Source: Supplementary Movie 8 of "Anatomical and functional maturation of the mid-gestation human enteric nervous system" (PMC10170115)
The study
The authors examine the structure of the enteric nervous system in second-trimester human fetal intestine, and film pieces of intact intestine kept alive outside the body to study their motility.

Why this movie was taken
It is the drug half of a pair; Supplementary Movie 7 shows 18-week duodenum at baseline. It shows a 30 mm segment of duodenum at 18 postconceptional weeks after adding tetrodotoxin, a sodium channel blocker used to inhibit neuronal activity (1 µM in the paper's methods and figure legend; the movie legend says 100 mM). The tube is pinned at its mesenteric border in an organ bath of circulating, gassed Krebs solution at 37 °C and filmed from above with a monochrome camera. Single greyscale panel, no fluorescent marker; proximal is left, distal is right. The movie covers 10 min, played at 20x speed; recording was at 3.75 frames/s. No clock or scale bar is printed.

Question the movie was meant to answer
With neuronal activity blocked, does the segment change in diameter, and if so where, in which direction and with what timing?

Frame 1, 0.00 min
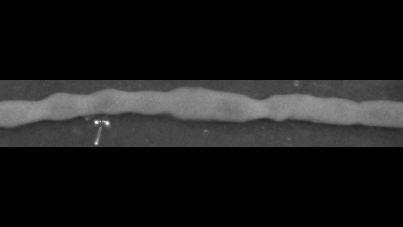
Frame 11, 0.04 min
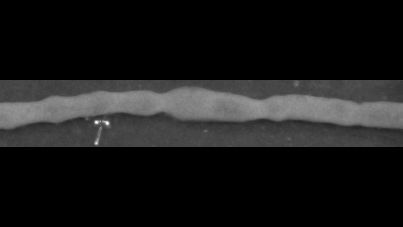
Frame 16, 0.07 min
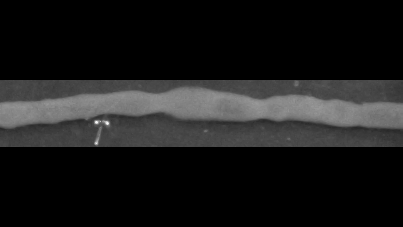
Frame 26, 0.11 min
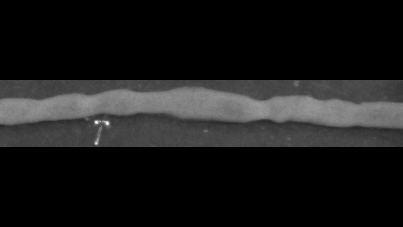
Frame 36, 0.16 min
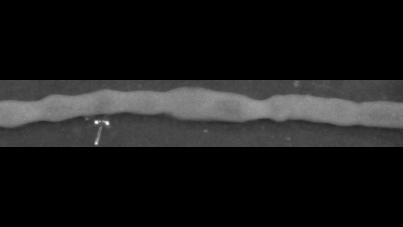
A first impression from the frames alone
A quiet, wide domain migrates orally over minutes, and ring-launching sites travel with its borders. Seen in frames: the wide stretch starts between mid-segment and the old waist. It moves orally by about three tube widths in ten minutes, fast in the first two minutes and slower afterwards. Rings pass at about one tube width per 5 s, so the domain moves tens of times more slowly. Its proximal border launches oral rings while it moves, and late in the movie its distal border launches anal ones. A launching site that follows the border is hard to explain with one anatomically fixed pacemaker cluster. Inference: the wall may switch between a relaxed and a tonic state across a moving front. Stretch or a strain gradient at the border may then set where rings begin, or oral rings may pump a bolus orally. Drifting start sites are known from chick embryo gut (PMC9465477, cited in the notes). What stands out here is their link to the border of a distended domain.

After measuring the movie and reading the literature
Quiet bulge creeps backwards along nerve-blocked fetal gut
In one piece of 18-week human fetal duodenum treated with a nerve blocker, one wide, almost motionless stretch creeps towards the stomach end over about eight minutes while the wall hardly moves, and the first visible point of the rings on its stomach side retreats with its edge.

Missing first: no luminal tracer, pressure record or baseline movie exists here, so the cause of what follows is untested. It is one domain in one specimen.

Contraction rings in fetal gut can be made without nerves. In this nerve-blocked 18-week duodenum they do not cover the whole tube. A wide stretch lies almost still between two ring trains and creeps towards the stomach end.

The creep is real. The still band runs obliquely through the diameter map. Its proximal border moved 77 px, 3.2 tube widths, by 8.4 min; its distal border moved 63 px by 9.8 min, fast at first, then about 5 px/min. The bath did not move. Four patches of wall texture within its path drifted only 5-10 px, with a synthetic shift recovered as control. Fixed places narrow or widen as the band leaves or arrives. A state, or contents, passes through a nearly stationary wall.

Proximal rings are first seen near the moving border: 56 rings, start moving from 164 to 93 px, mostly within 6 px of the edge. From about 6 min the distal border also sends rings anally. That the border causes the start is not shown. Ring-to-ring changes do not correlate (rho 0.11), 'start' means first visible contraction, and the phase gradient does not flatten at the border, hinting at rings arriving unseen. One source beneath the domain feeding both sides is excluded: they run at about 0.114 and 0.106 Hz, and the late distal-border rings keep step with the distal train.

I lean, at about 45%, to a fluid bolus pushed orally by the distal train, which runs into the domain. Length and cross-section trade off at near-constant volume (CV 2.0%), but control windows reach 2.9-4.0%, volume was not constant before 2.2 min, and the early in-phase pulsing of the bulge is not coherent with border rings later. A moving relaxed state of the muscle is almost as likely.

In two 14-week movies, with and without drug, quiet zones have moving borders too, but by the end rings run inward at 4 of 4 borders and the zones shrink. A moving border that emits rings outward was clear in 0 of 5 other movies.

The paper plots 150 s of this condition, showing a still band and its edge but not the migration. Drifting wave origins under nerve block are known in chick (PMC9465477). What is left is their association with a moving quiet domain, in one human specimen; two likely papers could not be opened.

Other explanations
1. Moving relaxed/tonic muscle state without transported contents, about 35%. For: state crosses a nearly still wall. Against: length-area trade-off, mildly. Needs tracer or pressure.
2. Border strain sets the true ring origin (can accompany either reading), about 15%. For: first visible point stays within about 6 px of the edge in most of 56 rings. Against: no ring-to-ring link (rho 0.11, though border steps are coarse); phase gradient stays 0.11-0.15 rad/px up to the proximal border instead of flattening, which leans towards rings arriving unseen from inside; 0 of 5 other movies show it; start is defined by visibility, so partly circular.
3. One hidden source inside the domain feeding both borders: rejected. Late distal-border rings share the distal train's frequency (x=165 about 0.106-0.107 Hz in 7-10 min, within about 0.3 cycle of x=215 over 5-9.7 min) while x=85 slips against them. A hidden source for the proximal train alone is not excluded.
4. Wall sliding, stage or bath drift: rejected as the main cause.
5. Transient after drug addition or slow pressure change: untestable without Movie 7 or time since addition; could underlie 1 or the leading reading.
6. Detuned oscillator chain with frequency steps: fits the different frequencies, does not by itself give a wide moving bulge.

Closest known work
Nearest opened: PMC9465477, simulated chick gut: myogenic wave origins drift slowly, and it notes similar continuous drift before and after TTX in chick data. Same: drifting nerve-independent origins. Left as new: the drift accompanies the edge of a wide quiet domain that crosses the wall, in human tissue, one case.
PMC8874353 (opened): chick jejunum, TTX makes origins appear outside usual zones; nothing on distension or a moving border in passages read.
PMC5319669 (opened): chick gut waves nucleate, travel both ways, annihilate; no moving quiet domain in passages read.
PMC4740389 (opened): nerve-blocked mouse intestine shows frequency steps and dislocations; no wide quiet domain in passages read.
PMC7494877 (abstract only): amplitude modulated at frequency steps. PMC11903454 (abstract only): suppression organises wave origins in chick caecum.
PMC6158196 (title on mechanosensitive smooth muscle waves, cited) and PMC6826228 (peristaltic reflex embryogenesis, cited) could not be opened, so prior art there is unchecked.

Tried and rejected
Drift and wall sliding. One hidden source driving both borders. Early in-phase pulses as proof of hydraulic coupling: not coherent later. Volume conservation as proof: controls nearly as constant, and not constant before 2.2 min. Ring-to-ring link of start and border: absent. Automatic border tracking on M1 collapsed to one column in most rows, so M1 is judged by its maps only. The M5/M6 tracker is noisy early but shows shrinkage and inward rings at the end. Amplitude-based proximal border is unreliable after about 4 min and after 8.5 min; the diameter edge was used. Literature searches on ripples with lumen fluid and on distension gave nothing closer.

